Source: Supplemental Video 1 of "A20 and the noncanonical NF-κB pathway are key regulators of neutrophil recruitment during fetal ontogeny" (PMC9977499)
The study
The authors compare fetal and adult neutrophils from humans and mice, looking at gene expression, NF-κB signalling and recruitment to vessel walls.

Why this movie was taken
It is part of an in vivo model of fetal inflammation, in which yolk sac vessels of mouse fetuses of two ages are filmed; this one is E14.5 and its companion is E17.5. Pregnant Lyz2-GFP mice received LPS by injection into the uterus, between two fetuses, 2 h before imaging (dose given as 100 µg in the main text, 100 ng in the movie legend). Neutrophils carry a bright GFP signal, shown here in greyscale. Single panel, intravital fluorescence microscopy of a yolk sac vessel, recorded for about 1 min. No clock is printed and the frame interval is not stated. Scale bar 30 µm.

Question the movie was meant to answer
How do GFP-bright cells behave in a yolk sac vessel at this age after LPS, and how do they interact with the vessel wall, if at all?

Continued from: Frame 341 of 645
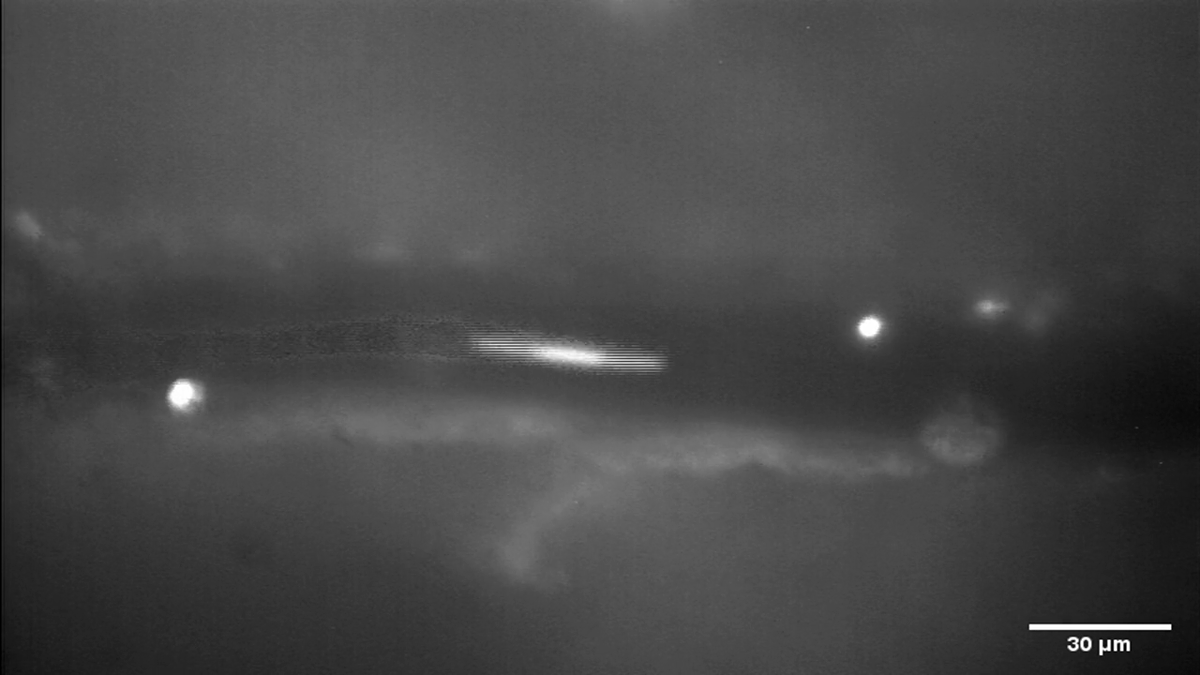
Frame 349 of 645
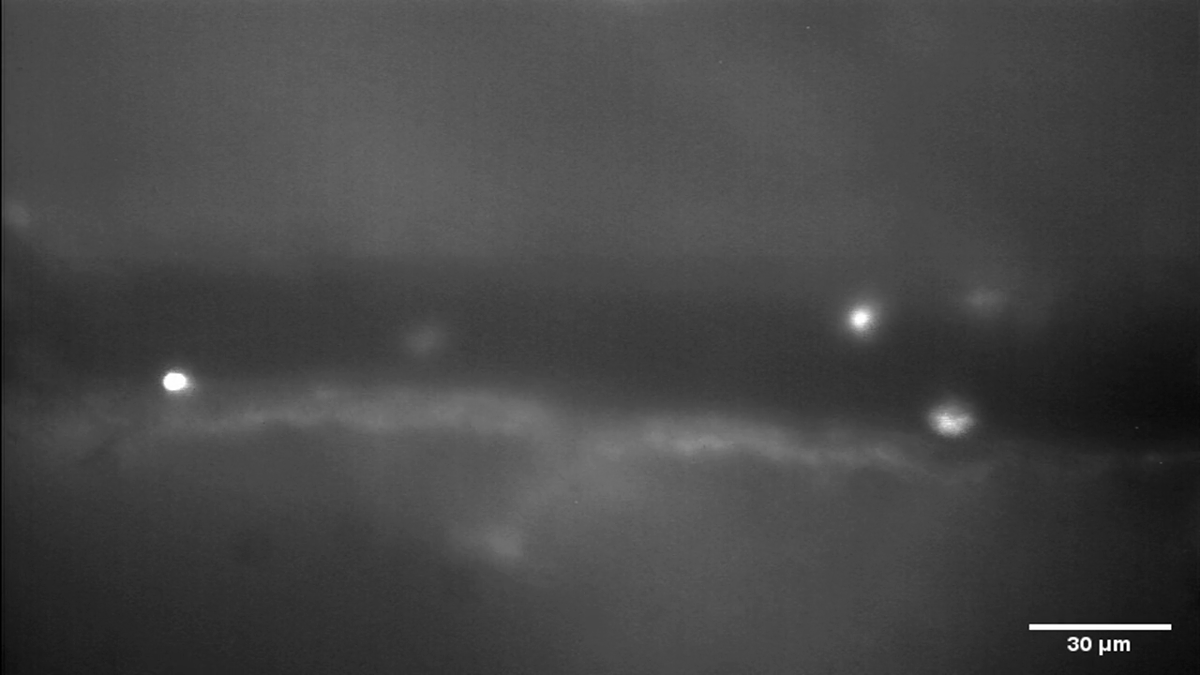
The passing GFP-bright cell, probably a neutrophil, is not captured. It reaches the downstream edge at frame 343, having covered about 115 µm in two frames, near 600 µm/s if timing is even, and is gone by 345. It runs at a steady pace across the whole view, far too fast for rolling on selectin bonds, and no new held cell appears along the wall. The faint cell in the lumen is not this traveller, because it lies upstream of the streak and stays in place relative to the vessel, so it is probably the one noted before.

The held neutrophil candidates keep resisting flow. The two compact cells shift about 3 µm with the wall, and their spacing changes by less than 1 µm. The large cell tightens from a broad ring to about 9 µm while the lumen cell blurs slightly, which is refocusing rather than a shape change. Stable arrest and fast passage thus coexist, with no tethering, rolling or crawling visible between them.

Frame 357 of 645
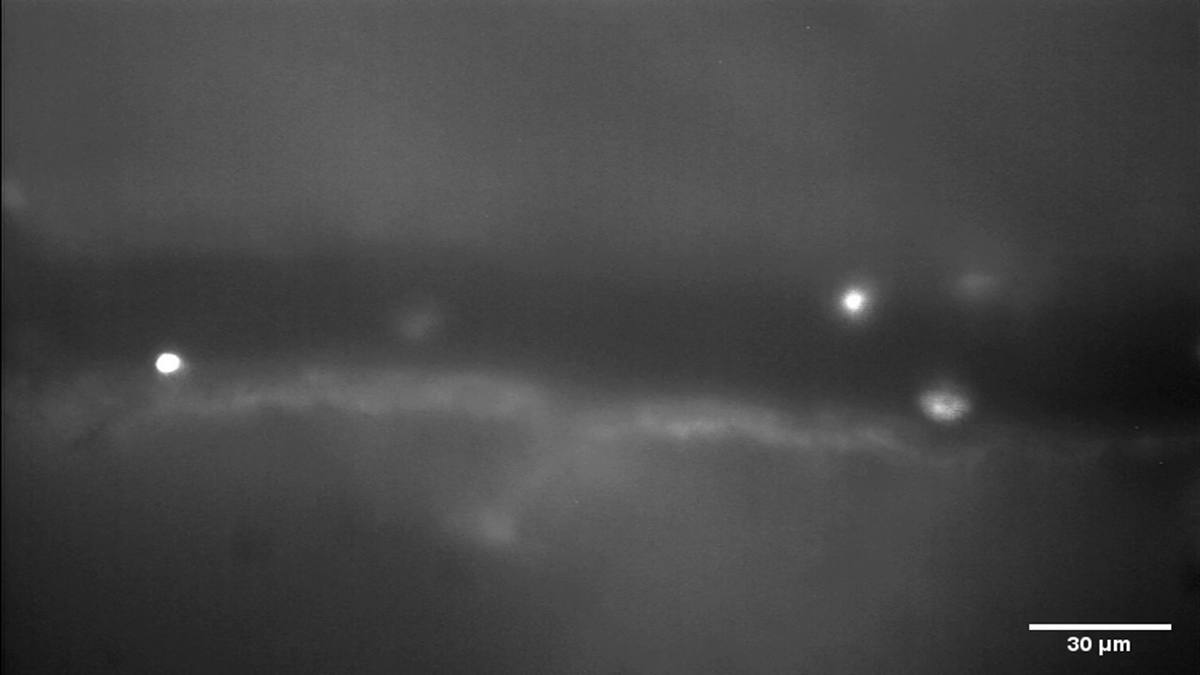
The held neutrophil candidates stay anchored while the tissue carries them, and no new interaction with the endothelium appears in this interval, about 0.7 s if timing is even. Both compact cells shift about 4 µm, mostly across the vessel, with their spacing unchanged to within 0.5 µm. The wall, the side branch and the faint lumen cell move similarly. This shift is steadier than the earlier jerk, as expected from a slower phase of breathing or fetal motion.

The large cell moves about 1 µm less, but its faint neighbour near the opposite wall also lags, so slight tilting of the tissue explains this better than crawling. Its outline becomes a little broader and more oval. At about 10 µm, this fits another small focus change, and spreading cannot be inferred from so brief a change. No labelled cell clearly crosses the lumen, so capture from flow is not tested again.

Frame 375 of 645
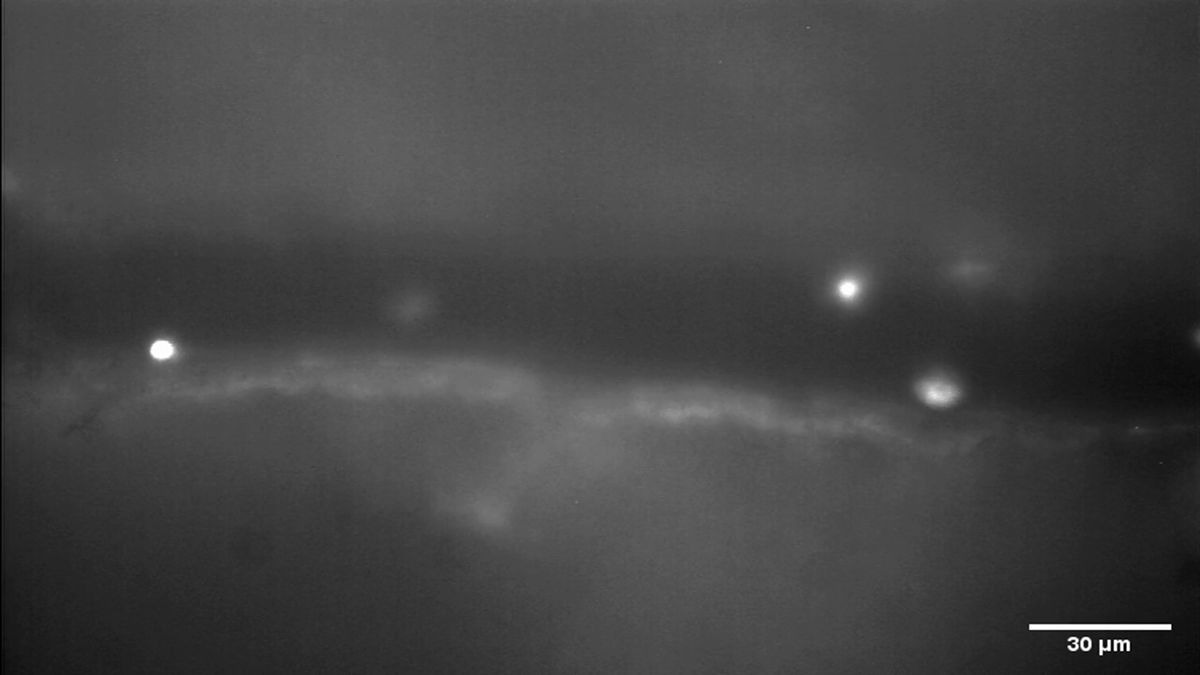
Another GFP-bright cell, probably a neutrophil, travels with the blood and is not visibly captured. It crosses the whole view between frames 359 and 363, covering about 102 and then 114 µm in two-frame steps, near 550–600 µm/s if timing is even, in the earlier travellers' direction and much faster than selectin-mediated rolling. In projection it passes close to the large held cell without stopping, so again an adherent cell does not visibly recruit a passing one. Depth is unknown, and the two may never have touched.

A small bright cell at the downstream edge is unlikely to be this traveller arresting: a trace of it was there before the pass, and tissue drift now brings more of it into view.

The held neutrophil candidates, anchored for about 35 s if timing is even, shift steadily by 3 µm with the wall. Their spacing changes by no more than about 0.5 µm, giving no sign of crawling or detachment.

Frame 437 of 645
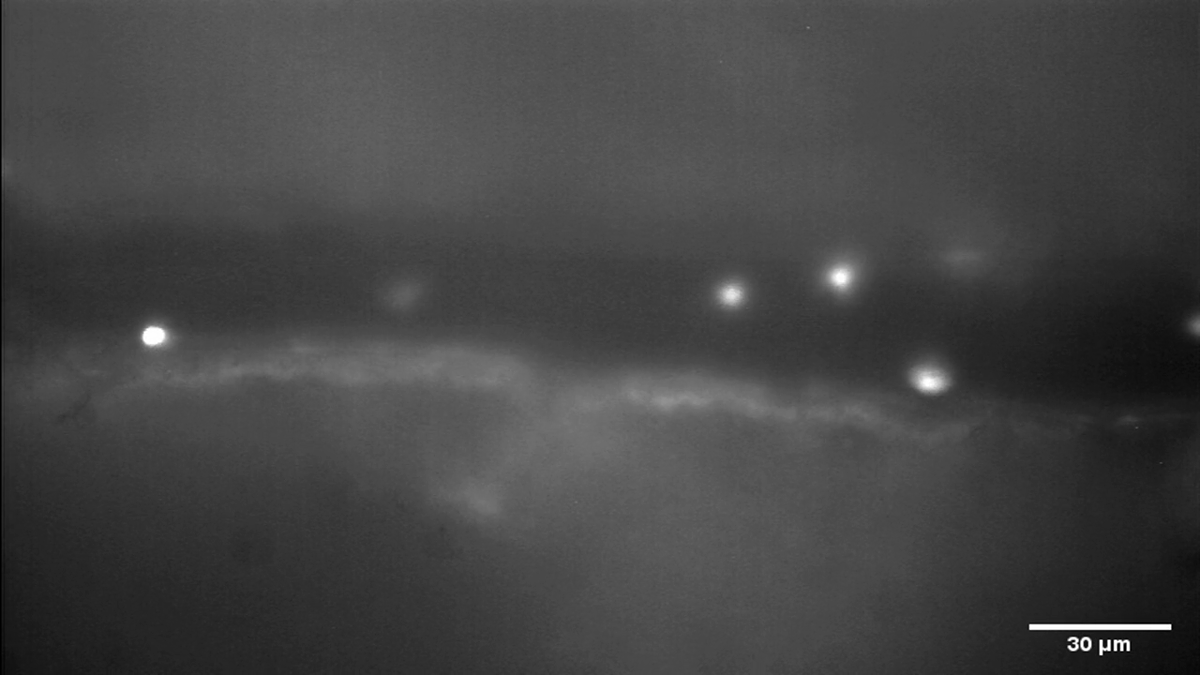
The vessel wall catches a cell from flow for the first time in this movie. Two GFP-bright neutrophil candidates arrive in file. The leader covers about 67 µm between frames 415 and 417, near 360 µm/s if timing is even. By frame 419 a compact, unsmeared cell sits about 32 µm further on, where none was before, and the simplest link is that the leader has been stopped within about 0.2 s. The follower, at about 460 µm/s, then passes it in projection and leaves, so the wall holds one cell while flow continues. Further streaks at frames 427 and 435 are not caught.

The captured cell is braking but not yet still. It moves downstream relative to the older lumen cell at roughly 14 µm/s around frame 420, 9 then 6 µm/s just after, and about 2–3 µm/s by frame 437, closing the gap from about 32 to 23.5 µm. That fits a selectin tether turning into ever slower rolling on the near or far wall, with integrins perhaps already engaging. The older held cells move only with the tissue. The newcomer stopped 32 µm short of its nearest held neighbour downstream, so direct capture by endothelium is more likely than recruitment by an adherent leukocyte.

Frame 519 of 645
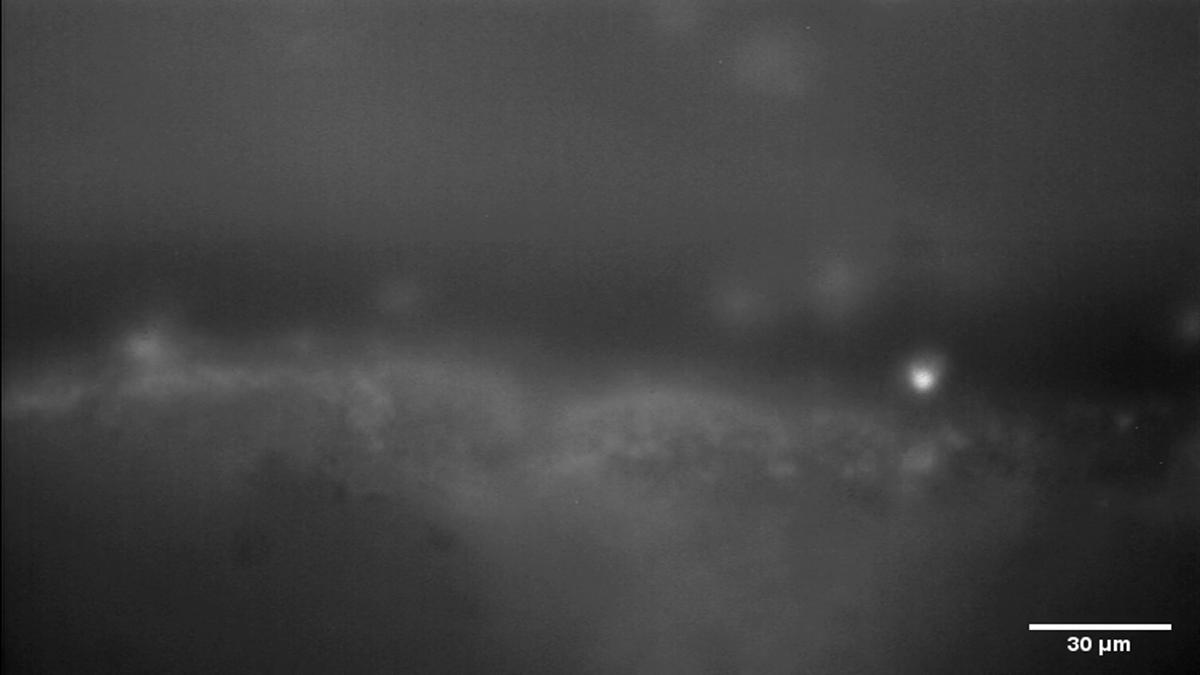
The newly caught neutrophil candidate completes the step from slow movement to standstill. Its spacing from the held lumen cell shrinks from about 23.5 to 21 µm by frame 451, roughly 2 µm/s if timing is even, then settles near 20.5 µm from about frame 457 through 495. From first stop to rest it has braked smoothly for about 3.5 s over some 12 µm, then held still for several seconds. This fits selectin-mediated rolling ending in integrin arrest, a switch chemokines can trigger within seconds in adult neutrophils. It remains short of the 30 s adhesion criterion, and integrins are inferred. Flow has not stopped, since faint streaks still cross upstream at frames 447, 451 and 455.

The older cells stay anchored, now for about 48 s. At frame 519 the compact cells blur while the large one sharpens to about 6 µm, a focus change, not detachment or rounding. Both lumen cells are still there, about 21 µm apart within the blur. Labelled cells newly visible beyond the opposite wall came into focus, so they are no evidence of emigration.

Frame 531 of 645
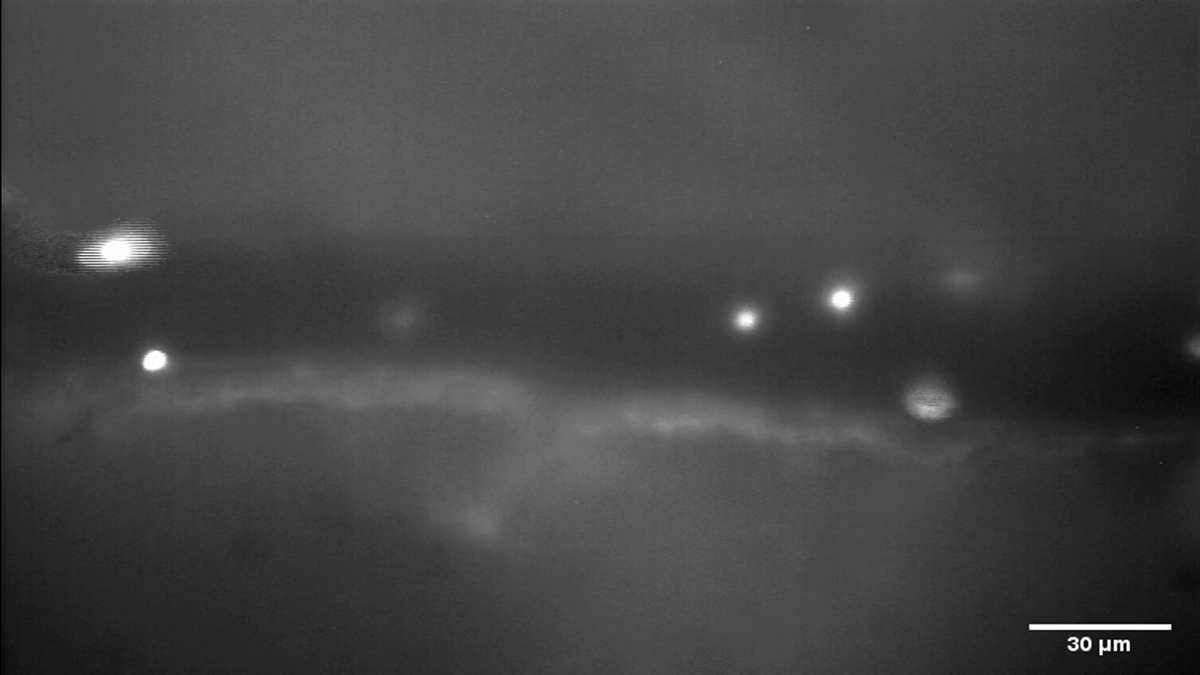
The newly caught neutrophil candidate stays arrested. As it comes back into focus, it lies about 21 µm from the older lumen cell, within about 1 µm of where it settled, and both move 4 µm with the tissue. It has now held for roughly 6 s if timing is even, still short of the 30 s criterion. The two sharpen almost together, so they sit at similar depth, probably on the same near or far wall. That fits endothelium there catching cells, with integrin bonds still only a guess.

Flow continues: another GFP-bright cell enters upstream near the opposite wall. If the glimpse at the edge is the same cell, it covered about 25 µm in two frames, near 130 µm/s. That is slower than earlier travellers but far above rolling; a low-velocity phase of the pulse or slower near-wall flow could explain it. Whether it is captured is not yet visible. The large cell broadens to a ring of about 11 µm as the others sharpen, which is defocus rather than spreading.

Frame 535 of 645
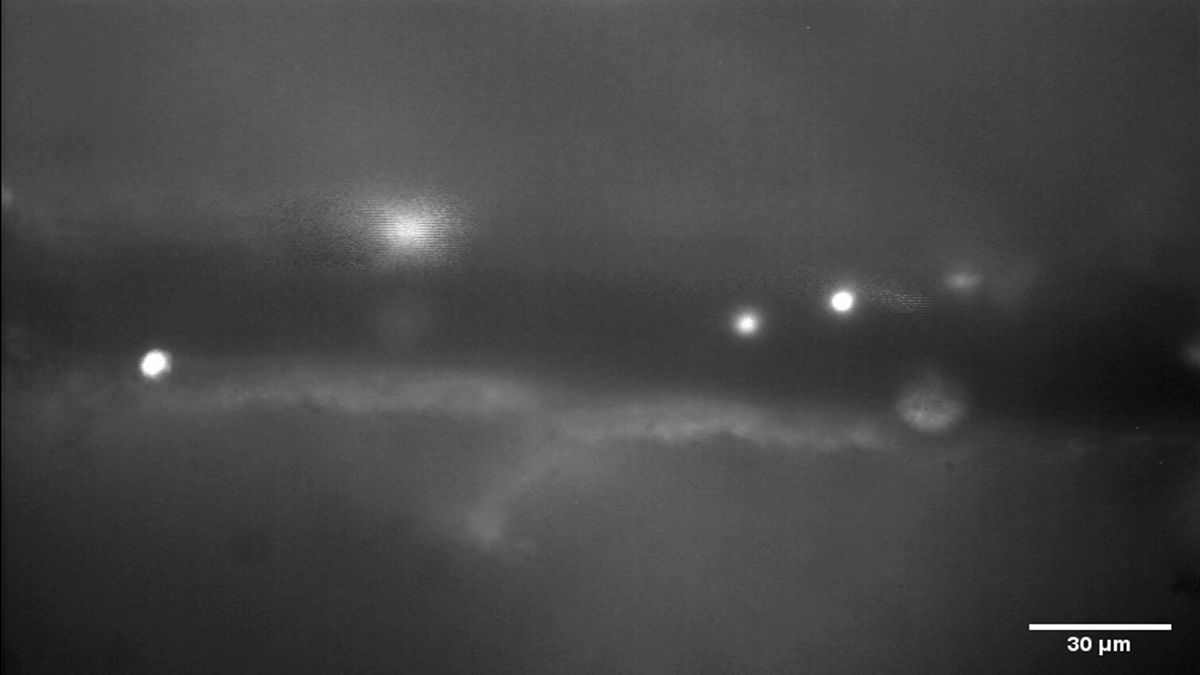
The latest arrival, probably a neutrophil, is still carried by the blood along the opposite wall, and the endothelium has not visibly stopped it. It covers about 33 µm in two frames and about 25 µm in the next two, roughly 180 falling to 140 µm/s if timing is even. Even the slower speed is far above rolling, and its smear shows it is still moving. It looks broad and dimmer, so it lies out of the focal plane and is not spreading.

A second, fainter labelled cell passes farther downstream at the same time, covering about 55 µm in two frames, near 300 µm/s. Two cells moving at such different speeds together argue that position in the stream, not the heart's pulse alone, sets the pace: the slow cell is probably in the near-wall layer. Brief wall contact could also slow it, but no bond can be seen.

The newly caught candidate stays about 21 µm from the older lumen cell, and both move less than 1 µm, so its arrest persists. The large cell's ring widens from about 11 to 14 µm through further defocus.

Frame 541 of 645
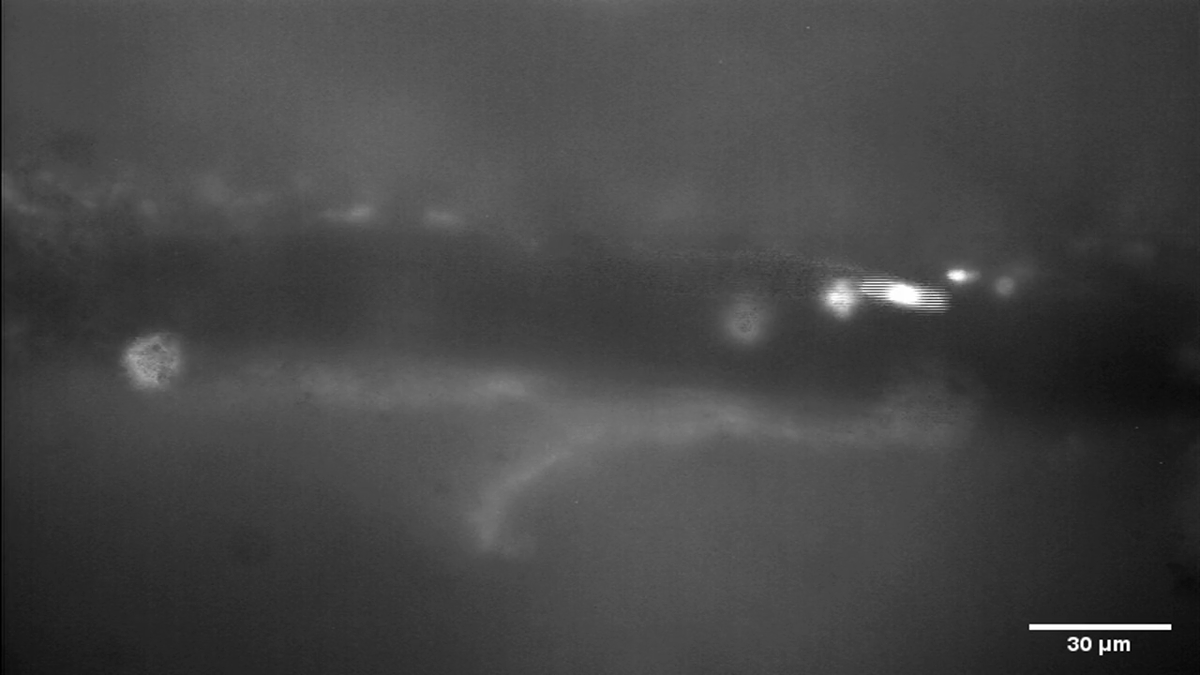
The arriving GFP-bright cell, probably a neutrophil, is swept onward without being captured. Its slowing was not the start of arrest: it covers about 22 and then 26 µm in two-frame steps along the opposite wall, then about 58 µm in the next two frames, or roughly 120, 140 and 310 µm/s if timing is even. Its smear lengthens too, supporting real acceleration. The gain comes as its path bends off the wall side toward mid-lumen, so it is probably moving from the slow near-wall layer into faster blood; release from a brief, weak wall contact would look the same.

In projection it passes within a few µm of the older lumen cell without pausing or dislodging it. Depth may separate them, so this tests cell-to-cell recruitment only weakly.

The newly caught candidate holds its 21 µm spacing, arrested for about 7 s. It blurs more than the older lumen cell, so their depths differ somewhat. The wall cell's widening to about 12 µm is defocus, not spreading.

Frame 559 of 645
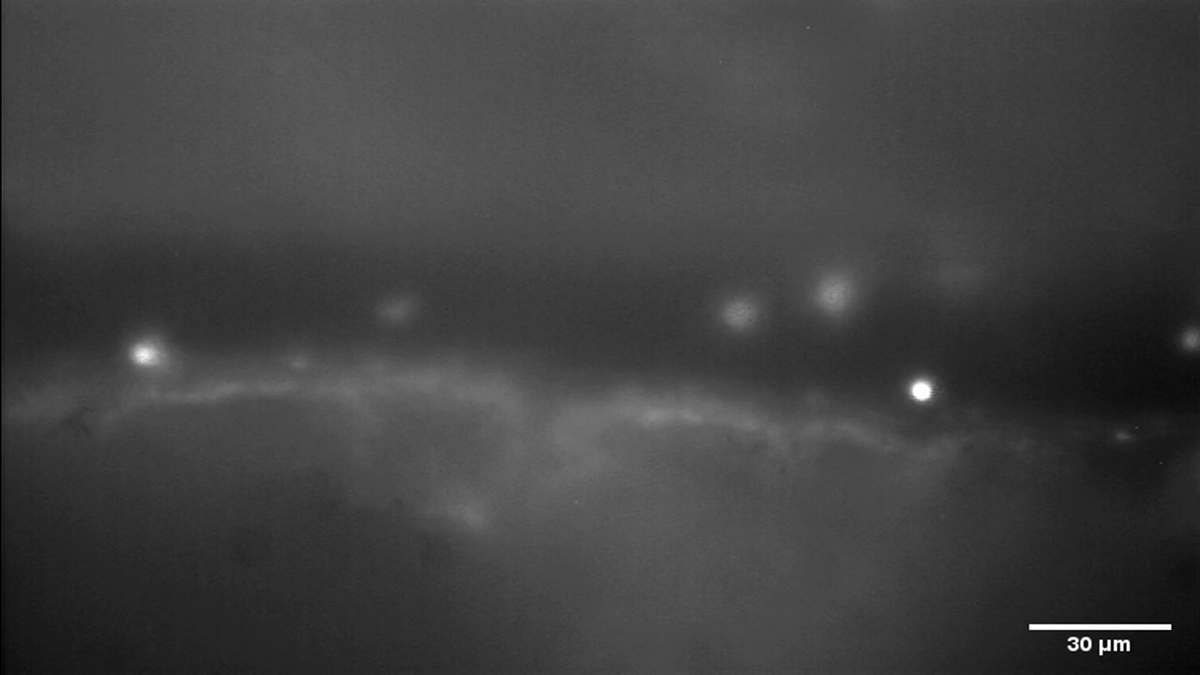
The fast GFP-bright cell, probably a neutrophil, is carried off without visible capture: at frame 543 it is leaving by the downstream edge, another 56 µm on, and it is gone by 545. The sharp cell now at the wall downstream of the side branch is no new arrest. A broad, faint disc lies there beforehand and tightens as the focal depth changes, so this is the original large cell, held for about 52 s if timing is even. The faint lumen cell upstream also reappears. The opposite-wall cells blur first, then the two lumen cells soften as the large cell sharpens, so attached cells sit at several depths around the endothelium.

The newly caught candidate keeps its 20–21 µm spacing from the older lumen cell, now about 9 s after settling. That supports stable arrest, though not the 30 s criterion, and integrins remain inferred.

A faint diagonal smear travels about 28 µm in two frames, near 150 µm/s, from beyond the opposite wall into the lumen. An earlier cell entered from that side and joined the main stream, so this is probably another arrival by a tributary; it is far too fast for transmigration.

